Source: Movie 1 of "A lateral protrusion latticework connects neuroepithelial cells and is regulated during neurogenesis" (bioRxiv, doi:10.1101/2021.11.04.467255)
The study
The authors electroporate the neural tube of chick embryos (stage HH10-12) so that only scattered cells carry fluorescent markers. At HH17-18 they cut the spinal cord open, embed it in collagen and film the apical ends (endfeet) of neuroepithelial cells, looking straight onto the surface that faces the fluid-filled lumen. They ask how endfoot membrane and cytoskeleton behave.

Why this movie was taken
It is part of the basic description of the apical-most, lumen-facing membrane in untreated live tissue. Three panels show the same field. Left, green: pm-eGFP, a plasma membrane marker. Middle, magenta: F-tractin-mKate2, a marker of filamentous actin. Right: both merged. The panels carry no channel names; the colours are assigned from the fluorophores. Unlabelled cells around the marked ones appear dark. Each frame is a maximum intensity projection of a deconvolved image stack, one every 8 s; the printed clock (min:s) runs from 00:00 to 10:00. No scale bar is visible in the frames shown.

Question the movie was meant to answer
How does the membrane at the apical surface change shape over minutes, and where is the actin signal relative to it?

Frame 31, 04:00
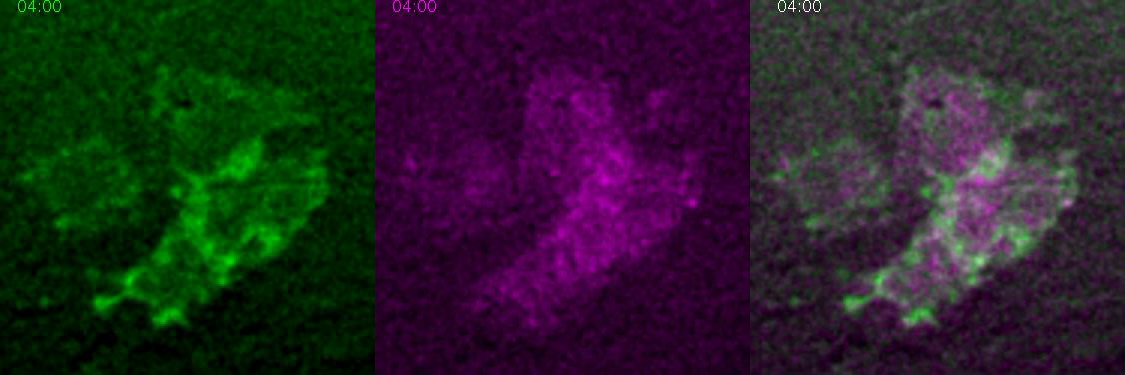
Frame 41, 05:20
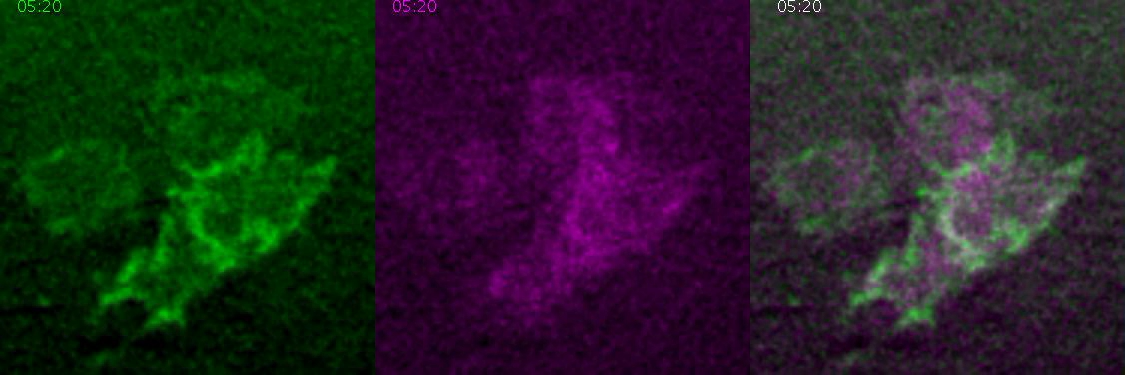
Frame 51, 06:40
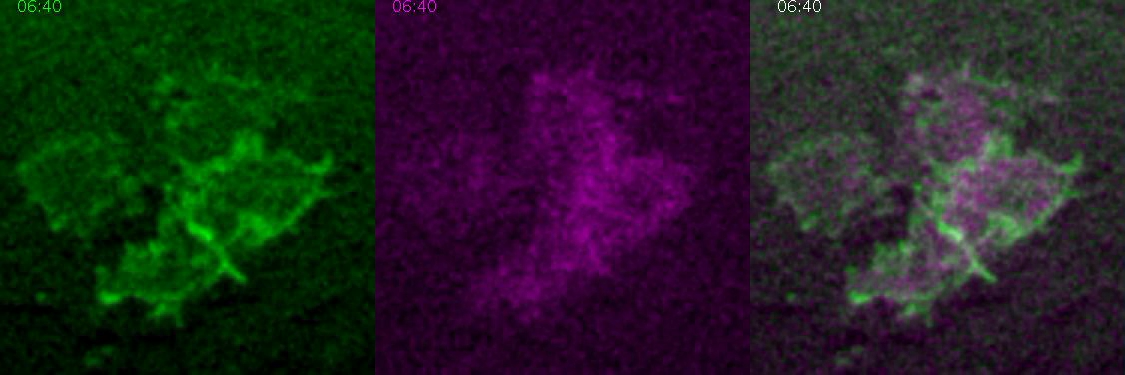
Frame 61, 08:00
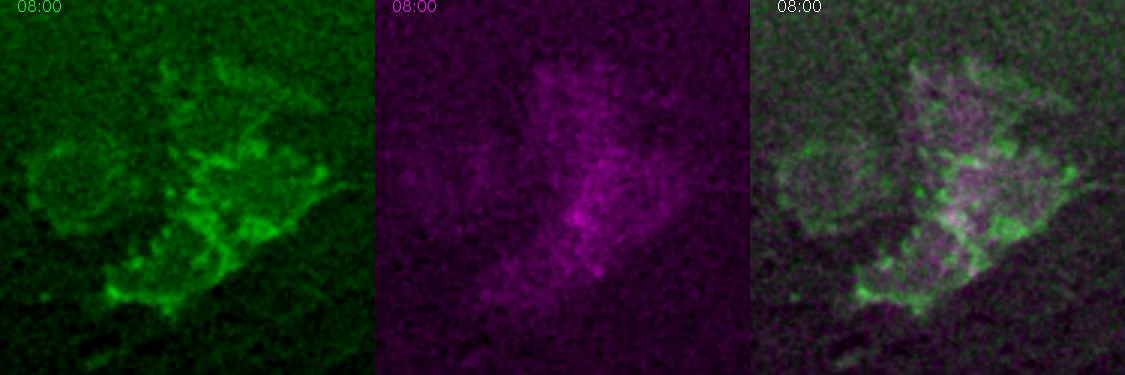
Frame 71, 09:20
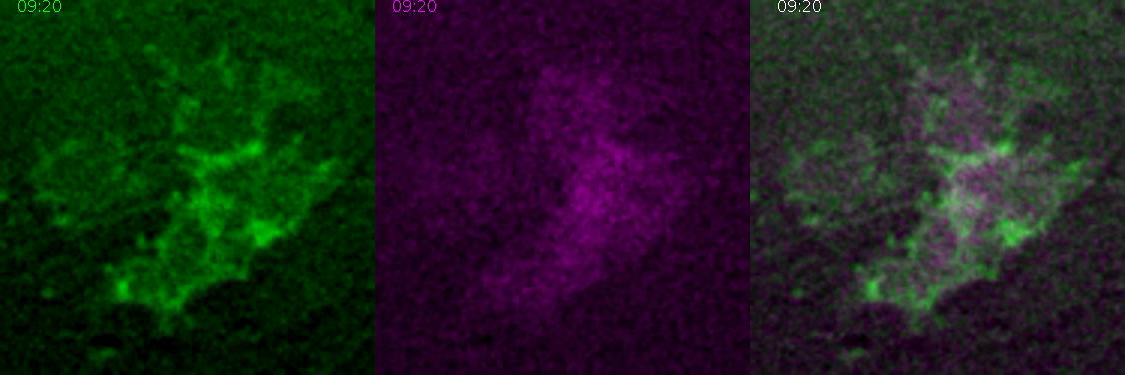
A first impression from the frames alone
A dense F-actin focus sits on the membrane patch before a long process appears there, then fades. Seen: pm-eGFP condenses into a compact patch at the border by 06:00-06:16 with an F-tractin focus on it. By 06:32-06:40 the focus has faded and a straight membrane process runs from the same site past the outer margin. Established: branched actin foci precede microvilli in intestinal epithelial cells (notes, PMC13200699). Inference: the focus may be a launching site whose actin is disassembled or moved into the protrusion. The later focus at the outer end of the border (08:00-08:48), lost as the lower margin juts out, follows the same order. Limits: only two cases, and the meeting-point focus lasted minutes without an obvious process. An upright projection tipping flat would look the same in a projection.

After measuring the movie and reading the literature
Actin-rich membrane spot before a process extends
In one event, on the fluid-facing surface of chick neural tube cells, a membrane ridge shortened to a bright actin-marked spot and about 20-30 s later a thin actin-containing process ran out along the same line, but the spot did not vanish and outgrowths in general did not follow actin spots, so a launching role is not supported.

Two tests needed for a launching claim could not be run: unprojected stacks and acute inhibition of actin nucleators. A third, whether actin foci generally precede outgrowths, was run and did not support it.

The order of events is real in 1 event. At the border of two labelled endfeet the membrane bar shortens from 62 to 25 px between 05:20 and 06:08 and brightens; a coincident F-tractin spot peaks at 06:00-06:08, more than four SD above the labelled area. From 06:24 a thin line runs from the patch along the same axis, crosses the margin at 06:32-06:40, reaches about 0.9 um beyond it and is withdrawn by 07:36. Repeated frames, drift and bleaching do not explain it.

The rest of the first reader's account fails. The focus dips by about a quarter, is near its maximum again at 07:04 with the process still out, and is re-detected until 07:28. The membrane patch stays bright and F-tractin lines the process. Disassembly is contradicted; movement of some actin into the shaft remains possible, though total actin in the window rises. The second case is weak: that focus marks the tip of the retracted process, and the later spur forms about 22 px away.

Across 25 candidate outgrowths in this movie, found by a detector that recovers the known process, actin near the base beforehand was at percentile 0.49 (SE 0.05) of the same place at other times; in a wider radius, which includes the focus, 0.60 (SE 0.06), a slight lean toward the reader that is not convincing. None of Movies 2, 4 and 13 gave clear support, and only Movie 2 is comparable.

My reading, at about 50%, is one actin-bearing ridge or finger that shortens and re-extends. In the shortening phase length and brightness run opposite in both channels (-0.96 and -0.79, 7 frames). In the extension phase they do not (+0.18 and +0.14), which speaks against simple tipping. Tilt, true retraction and the driver of extension are untested.

The source shows this field in Fig 2A in green only and calls these apical structures actin-rich; Fig 5 and Supplementary Fig 2 concern lateral protrusions. Actin spots before microvilli or filopodia are established elsewhere. What is left as new is one ambiguous event in another tissue.

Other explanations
(a) Launching focus whose actin converges into the process: about 25%. For: patch F-tractin falls 1.70 to 1.26 while shaft rises 0.80 to 1.46 and outer segment 0.40 to 0.97 (frames 47-53). Against: patch returns to 1.62 at frame 54; window total rises 0.683 to 0.775, so not pure transfer; no convincing enrichment over 25 candidate outgrowths. (b) Chance coincidence of border actin and a nearby process: about 20%. For: another focus lasts frames 1-28, and the reader noted no obvious process from it. Against: shared axis and close timing. (c) Noise, drift or bleaching: about 5%; the checks argue against it for focus and process. The reader's disassembly of the focus is contradicted by its return.

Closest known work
Nearest: PMC13200699 (opened in passages): in CL4 cells cortactin and P16B puncta precede espin by about 1-2 min and elongate into microvilli. Same: spot, then finger. Differs: many events, branched-actin and bundler markers; here 1 event with F-tractin only. PMC5651867 (opened): actin gathers at the leading edge before myosin X and filopodium initiation; other cell and surface. PMC6704121 (opened): zebrafish microridges start as Arp2/3-dependent actin punctae. PMC2682576 (opened): actin lags membrane in 2.4% of I-BAR filopodia dynamics. PMC8995095 (opened): published version of the source. PMC11789279: abstract only. Left as new: only the tissue, and a spot that persists after the process forms, in 1 event.

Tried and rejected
Spike-by-opening onsets in four movies: Movie 1 n 34, mean percentile 0.45 (20 px) and 0.53 (45 px), but text and edge objects are included; Movie 2 0.57 and 0.44; Movie 13 0.49 and 0.67; Movie 4 0.17 and 0.34, with missing values counted as 0. Cell-restricted version missed the known frame-51 process, so discarded; its percentiles (0.04-0.43) also count missing values as 0 (a check crashed). Margin-band detector that recovers the process: 25 onsets, percentile 0.49 (SE 0.05) within 20 px, 0.60 (SE 0.06) within 58 px, chance 0.5; target event 0.17 and 0.89. Its wide-radius value is mildly in favour of the reader, about 1.7 SE. Length-brightness opposition fails in the extension phase. Membrane-first lag: not robust.

